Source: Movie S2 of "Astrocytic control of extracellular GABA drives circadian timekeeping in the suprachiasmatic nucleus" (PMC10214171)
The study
The authors culture slices of the mouse suprachiasmatic nucleus (SCN), the brain's main circadian clock, and use light-emitting reporters and drugs to ask how extracellular GABA behaves over the day and what GABA transporters do in the slice.

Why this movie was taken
It is the vehicle (solvent only) control for a companion recording with 50 µM (S)-SNAP 5114, an inhibitor of the GABA transporter GAT3. One living SCN explant is shown in three side-by-side grey-scale panels. Left: PER2::LUC bioluminescence, reporting the molecular clock. Middle: Syn.jRCaMP1a fluorescence, reporting calcium inside neurons. Right: Syn.iGABASnFR fluorescence, a membrane-targeted sensor of extracellular GABA expressed from a neuronal promoter. A baseline interval comes first; the label "+ Vehicle" at upper left marks the treatment interval. The recording is on a circadian time scale, but no clock or scale bar is visible in the frames seen, and the frame interval and total duration are not given.

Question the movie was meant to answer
How does the signal in each of the three panels behave over time, before and after vehicle is added?

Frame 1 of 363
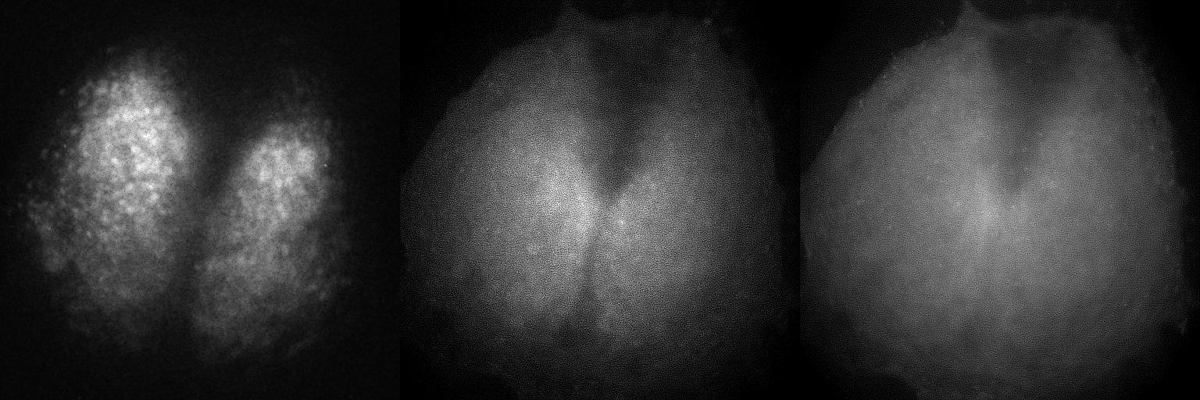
The mouse SCN is a paired nucleus flanking the third ventricle, and nearly all its neurons use GABA. In each cell, CLOCK/BMAL1 drives Per and Cry transcription, and PER and CRY proteins then feed back to repress it over about 24 hours. Synaptic and peptide signalling, together with astrocytes, keep the cells in step. From other work, neuronal calcium peaks in circadian day, several hours before PER2. Extracellular GABA reflects the balance between release and uptake by transporters, including GAT3, which is mainly astrocytic in the SCN. This slice will receive only solvent, so it tests whether its rhythms persist without GAT3 block.

The explant is in baseline, with no treatment label yet. Both nuclei contain substantial PER2, resolved as many cell-sized spots and strongest in what is probably the dorsal SCN, beside the open ventricle; PER2 is weaker ventrally. Neuronal calcium signal is strongest along the midline, where the two nuclei meet. The GABA sensor is more even across the slice, as expected for a reporter spread over neuronal membranes and neuropil, though its expression level also shapes this pattern. The dorsal PER2 bias may reflect regional phase differences or reporter abundance; one frame cannot show whether any signal is rising or falling.

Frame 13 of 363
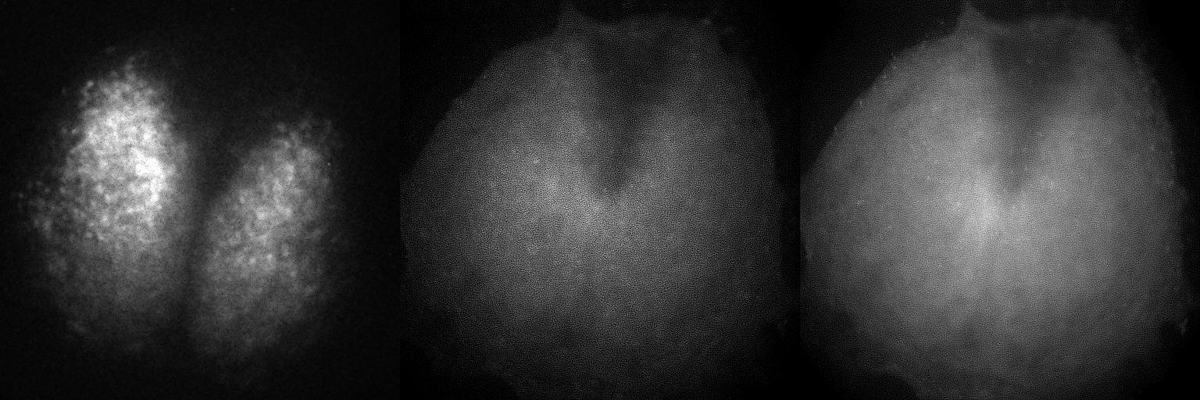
The slice is moving from circadian day towards night, and its three rhythms separate in phase. PER2 builds up, peaks near frame 7 and is falling by the end, probably as PER/CRY repress their own transcription and PER2 is degraded. The order within each nucleus is clear: the dorsomedial margins beside the ventricle peak and dim first, while the more central and medial cells peak four to five frames later and stay bright, most visibly in the larger nucleus. The smaller nucleus as a whole fades only about one frame sooner, so the main phase difference is across each nucleus rather than between the two.

Neuronal calcium falls throughout and its midline peak flattens, as expected if the neurons are becoming less excitable. This matches calcium leading PER2.

Extracellular GABA instead rises across the whole slice, most clearly later in the interval. Calcium and GABA sensors moving in opposite directions argues against shared focus or illumination drift. Since these GABAergic neurons are probably firing less, reduced uptake, perhaps by astrocytic transporters, or non-synaptic release could explain the rise; the frames cannot separate these.

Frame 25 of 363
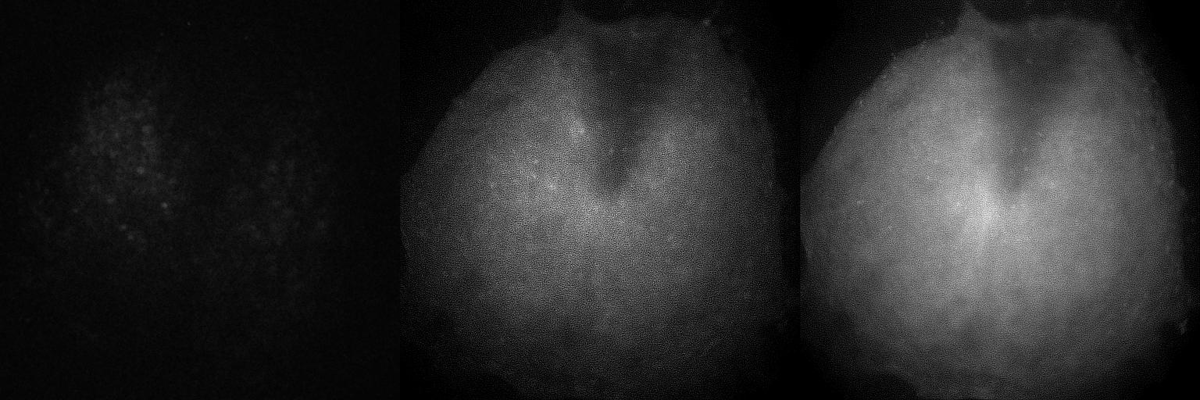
The slice passes through circadian night toward the next dawn. PER2 falls steadily and almost in parallel in both nuclei to near its trough, probably because repressed Per2 transcription no longer replaces degraded protein. The last PER2 sits in scattered single cells, mostly in the central part of the larger nucleus, so individual cells probably differ in phase or reporter level.

Neuronal calcium reaches its own low near frame 19, then starts to climb while PER2 is still falling. Discrete cells brighten beside the ventricle and in the neighbouring medial nucleus. This fits calcium leading PER2, and in other SCN slices dorsomedial cells are often phase-leading (PMC5562299).

Extracellular GABA rises a little further and then levels off high, strongest at the midline. It remains high as calcium begins to recover, so the two are not simple mirror images. Clearance may still be low, though no frame measures uptake.

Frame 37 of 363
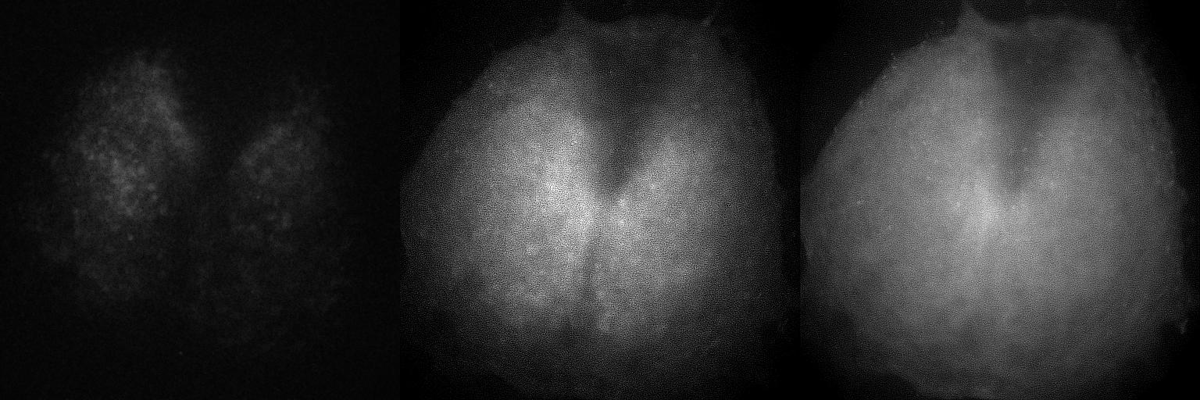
The slice enters a new circadian day. Neuronal calcium climbs steadily through the interval, spreading from the early dorsomedial cells to fill both nuclei, so that the unlabelled-looking ventral midline now stands out between them. This probably reflects neurons depolarising and firing more.

PER2 reaches its trough near frame 30, then rises increasingly fast. The new rise appears as a faint band along the dorsomedial margin beside the ventricle, while more central cells still glow, and then spreads laterally and ventrally. This is the phase wave known from other SCN slices, and it begins about 11 frames after calcium started to rise. Renewed CLOCK/BMAL1 drive, perhaps aided by calcium/CREB signalling to Per genes, could underlie it. The band is brighter in the larger nucleus but starts within about a frame on both sides, so the two nuclei are nearly in step.

Extracellular GABA falls across the slice and its midline peak flattens. A decline during rising activity suggests that clearance, rather than release alone, sets its level, though uptake is not measured.

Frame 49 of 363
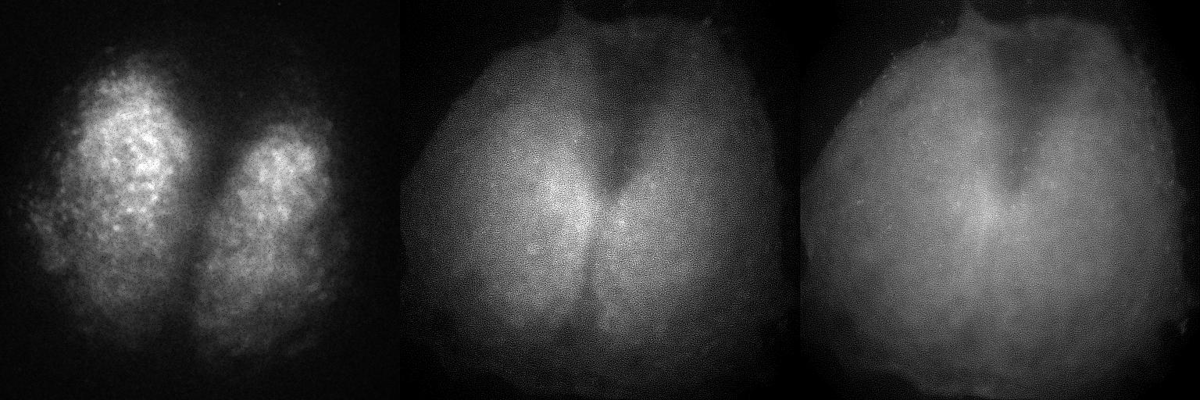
The slice moves through mid to late circadian day as the clock's transcriptional output builds up. PER2 climbs throughout in both nuclei. The dorsomedial band merges into a broad glow as central and then ventral cells catch up, with the ventral part of the smaller nucleus filling in last, while the margins themselves level off by the end. Synthesis probably outpaces degradation, with PER/CRY repression not yet dominant. Both nuclei reach half their rise together. Several cells that still glowed at the trough are again among the brightest, so reporter abundance explains part of their prominence.

Neuronal calcium peaks near frame 43 and has only begun to slip by the end, while PER2 is still rising. The decline starts along the dorsomedial margins beside the ventricle, which are already falling as the medial and ventral cells reach their peak. The calcium wave therefore runs in the same dorsomedial-to-ventral direction as the PER2 wave, and peaks hours ahead of it. The first cells to quieten are probably those that became active first.

Extracellular GABA sinks slightly further to a low close to the calcium peak, then stays low. It has not clearly rebounded as calcium starts to fall; continued daytime uptake could hold it down.

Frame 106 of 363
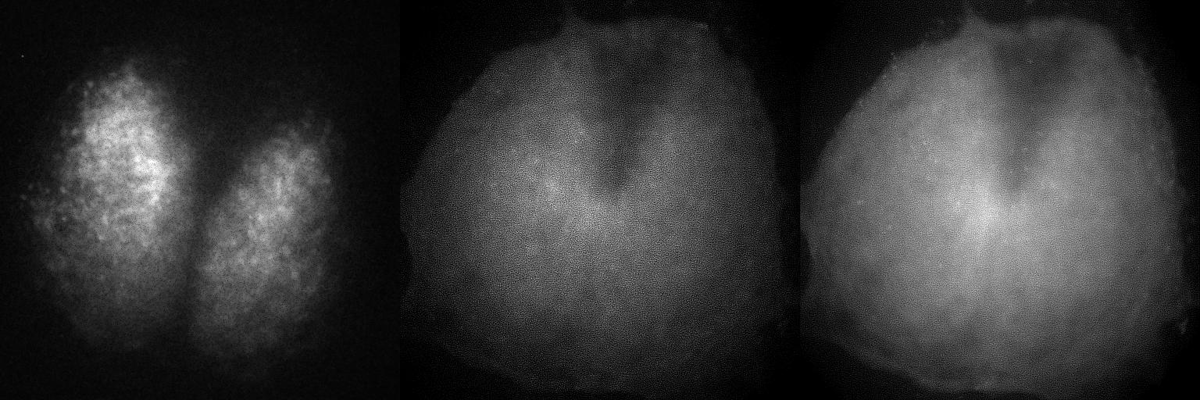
The slice completes another full circadian cycle, still in baseline, and moves from late day into early night. PER2 peaks near frame 53, collapses to a trough with only a few cells of the larger nucleus still glowing, then rises again from the dorsomedial margin and a central cluster to a second peak near frame 100. It is now a few frames past that peak: the dorsal edges are dimming while medial and ventral cells stay bright. Peaks recur about 47 frames apart, so if the period is near 24 hours, each frame spans roughly half an hour.

Neuronal calcium falls before PER2 does and restarts, with dorsomedial cells leading the later rise, when PER2 is only about half way down. It is well recovered by the PER2 trough, peaks near frame 90 with PER2 about half risen, and has fallen again. Extracellular GABA climbs as calcium drops, stays high through the night, sinks as calcium rises to its peak and is now high again.

This repeated order suggests stable network coupling. The second PER2 peak is only some 5 per cent smaller, while the calcium and GABA baselines creep upward, so the sensors are not simply bleaching. Low GABA at high calcium again fits rhythmic clearance, though uptake remains unmeasured.

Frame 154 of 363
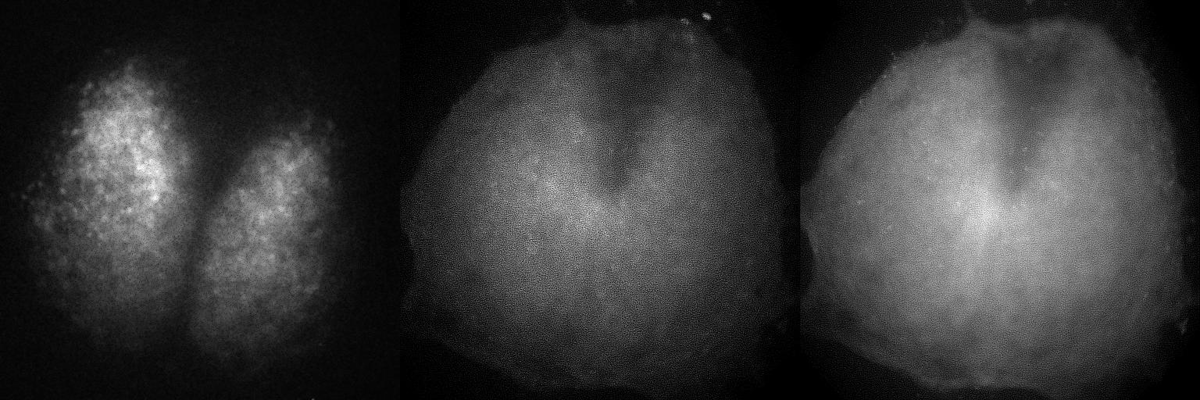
The slice runs one more full baseline cycle, with no treatment label yet, and after 48 frames all three reporters are close to where they started. The network is therefore keeping a stable period and phase order before vehicle is added. PER2 falls to its trough, leaving only scattered cells. It then returns in a central cluster of the larger nucleus and along the dorsomedial margins, spreads ventrally to a peak near frame 149, and is now just past it. The same medial cluster is again the brightest, so those cells probably have consistently strong reporter expression.

Neuronal calcium restarts around frame 112, when PER2 is about half way down, and is recovering well before the PER2 trough. It fills both nuclei while PER2 is still scarce, and peaks when PER2 is about half risen before falling.

Extracellular GABA is still high as calcium begins to recover, reaches its low a few frames after the calcium peak, and stays low as calcium starts to drop before rebounding. The GABA rhythm is thus nearly opposite to calcium with a lag of an hour or two. This fits slowly varying clearance better than release tracking activity directly, but rhythmic non-synaptic release remains possible.

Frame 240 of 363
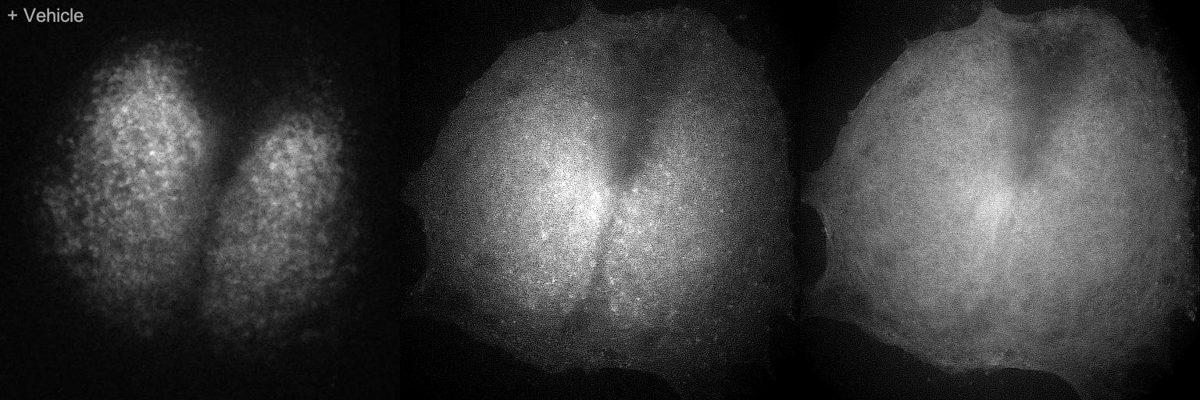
The SCN network keeps cycling after vehicle is added, so neither solvent nor handling stops or visibly resets the clock. The treatment label first appears near frame 180, when PER2 has just begun to leave its trough and neuronal calcium is climbing to its peak. PER2 then rises along the dorsomedial margins, peaks near frame 196, falls to scattered cells mostly in the larger nucleus, and has nearly completed another rise. The first peak in vehicle comes 47 frames after the last baseline peak, and its half-fallen state recurs after 48, which leaves room for a phase shift of about half an hour at most.

Calcium and GABA keep their order too. Neuronal calcium restarts when PER2 is half way down, peaks during the PER2 rise, and is now slipping while PER2 is high. Extracellular GABA rises as calcium falls, stays high into calcium's recovery, and is low again now. The solvent therefore spares whatever rhythmic clearance or release produces this swing, the baseline against which GAT3 block must be judged.

Cells look crisper and the explant has shifted since vehicle addition, probably from refocusing or handling, so small amplitude differences from baseline are not interpretable.

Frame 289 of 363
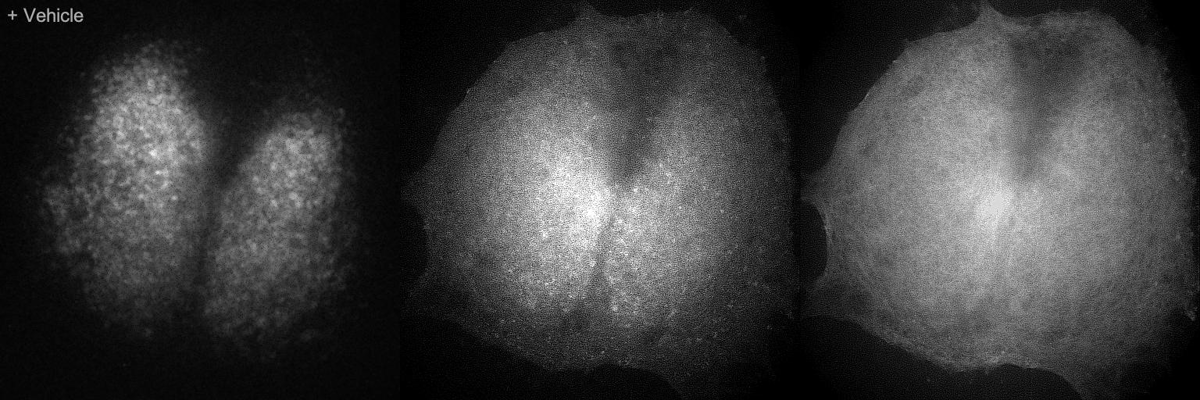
The SCN completes another full cycle in vehicle and returns, 49 frames later, to almost the same late-day state: PER2 high and nearing its peak, neuronal calcium past its peak, extracellular GABA low. No delayed solvent effect on period or phase order is apparent. The PER2 peak is several per cent lower than one cycle earlier, but this continues a gradual decline already present in baseline, so it gives no sign of solvent toxicity; substrate depletion or slow culture ageing could cause it.

PER2 peaks soon after the interval begins. Neuronal calcium restarts when PER2 is about half way down, and is well recovered by the PER2 trough. At the trough, a central cluster in the larger nucleus stays brighter than its surroundings and turns upward a frame or two before the dorsomedial margins light up. The margins then overtake it and reach half their rise about three frames sooner, so a few of these central cells may restart early, but as a group they are probably prominent because their reporter signal is strong.

Extracellular GABA rises while calcium falls and PER2 is still high, stays high into calcium's recovery, then drops as calcium climbs to its peak. Rhythmic uptake with a daytime maximum remains plausible, but this control cannot identify the transporter.

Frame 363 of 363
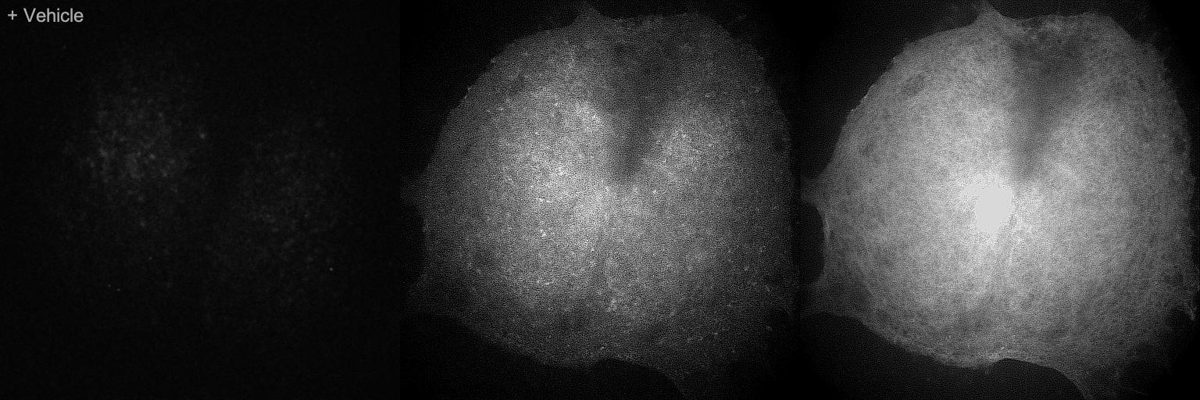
The SCN network runs another one and a half cycles in vehicle and ends near the next dawn: PER2 is almost gone, calcium is recovering in the dorsal and medial parts of both nuclei, and extracellular GABA is high. The slice passed through nearly this same state 48 frames earlier, so period and phase order hold to the end, although the last PER2 peak is again a little lower.

The dorsomedial margins again lead each PER2 wave, reaching half their rise about three frames before the central cluster. They also dim first after the PER2 peak, as expected if each cell runs its own PER/CRY feedback with a local phase. The central cluster keeps glowing through the trough and starts upward only a frame or two earlier, so it is probably bright rather than strongly phase-advanced.

Extracellular GABA drops as calcium surges, reaches its low a few frames after the calcium peak, and is rebounding while PER2 is still completing its rise. Solvent thus leaves this nocturnal GABA high intact. Rhythmic uptake remains the favoured guess; only a GAT3-blocked slice can test that transporter's part. The midline GABA sensor signal saturates at its high, and the brightest medial calcium clips at its peak, hiding the true amplitudes there.

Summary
SCN neurons each run a PER/CRY feedback loop, and network coupling keeps them in step. Across 363 frames this explant completed about seven and a half cycles, averaging 47.7 frames each. If the period is near 24 hours, a frame is about half an hour and the recording lasts about 7.5 days.

In each cycle, neuronal calcium began to recover when PER2 was only half way down, rose earliest dorsomedially, filled both nuclei, and peaked 10 to 12 frames before PER2 (near frames 43 and 53 in the first full cycle). PER2 rose along the dorsomedial margins around a glowing central cluster, spread ventrally, then collapsed from the margins first, probably through self-repression and degradation. Extracellular GABA climbed as calcium fell, stayed high through PER2's decline, and sank as calcium rose. Slow rhythmic clearance could explain this.

Vehicle arrived near frame 180, just after a PER2 trough, and the same sequence continued. PER2 peaks near frames 7, 53, 100 and 149 were followed by peaks near 196, 245, 293 and 341.

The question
All three signals oscillate with a stable period and order before and after vehicle. PER2 is high near frames 1, 106, 240 and 289 and nearly absent at 25 and 363. Calcium leads PER2 by roughly five to six hours, close to the four to six hours reported in other slices (PMC5562299). GABA is nearly opposite to calcium with a lag of an hour or two: high when calcium is low or recovering (frames 25, 106, 363) and low around and just after the calcium peak (frame 240). The PER2 peak interval across vehicle addition is 47 frames, like the others, so no obvious phase shift occurred.

PER2 peaks shrink by about 5 per cent of the first peak per cycle, to roughly two thirds by the end, while calcium and GABA baselines creep upward. These trends run through the baseline as well as vehicle. PER2 falls and the GABA sensor baseline rises in the same way in the paper's untreated recording, so they are not a vehicle effect.

The movie answers clearly for timing, but only partly for amplitude: focus and position changed at treatment, and the brightest midline GABA and calcium signals clip afterwards. It cannot itself show what GAT3 does. In the companion recording with the GAT3 inhibitor, the GABA swing largely disappears and PER2 amplitude drops sharply, neither of which happens here.

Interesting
First, extracellular GABA is high when neuronal calcium is low, yet stays high into calcium's recovery and low as calcium begins to fall. This could mean clearance, probably astrocytic, sets its level. I am confident of the timing, and other work supports the cause: a review reports that astrocytic GAT3 uptake lowers extracellular GABA by day (PMC7616557). Whether astrocytes also release GABA is open. Imaging astrocytic calcium alongside GABA, measuring GABA uptake by phase, and silencing neurons with tetrodotoxin would test it.

Second, the dorsomedial margins lead both the calcium and the PER2 wave, each by about two hours, while a central cluster in the larger nucleus glows through every PER2 trough. The cluster turns upward slightly before the margins but reaches half its rise later, so strong reporter expression is the likelier reason for its prominence, with perhaps a few early cells. Single-cell phase maps in several slices, with VIP or AVP markers, would separate these.

Third, the GABA sensor signal is always highest at the midline and saturates there in each high phase after vehicle, from about frame 200. Dense processes or weak local clearance could cause this, but higher sensor expression or thicker tissue is equally likely. Unsaturated recordings normalised to a co-expressed inert fluorophore, with saturating GABA added at the end, would separate these.

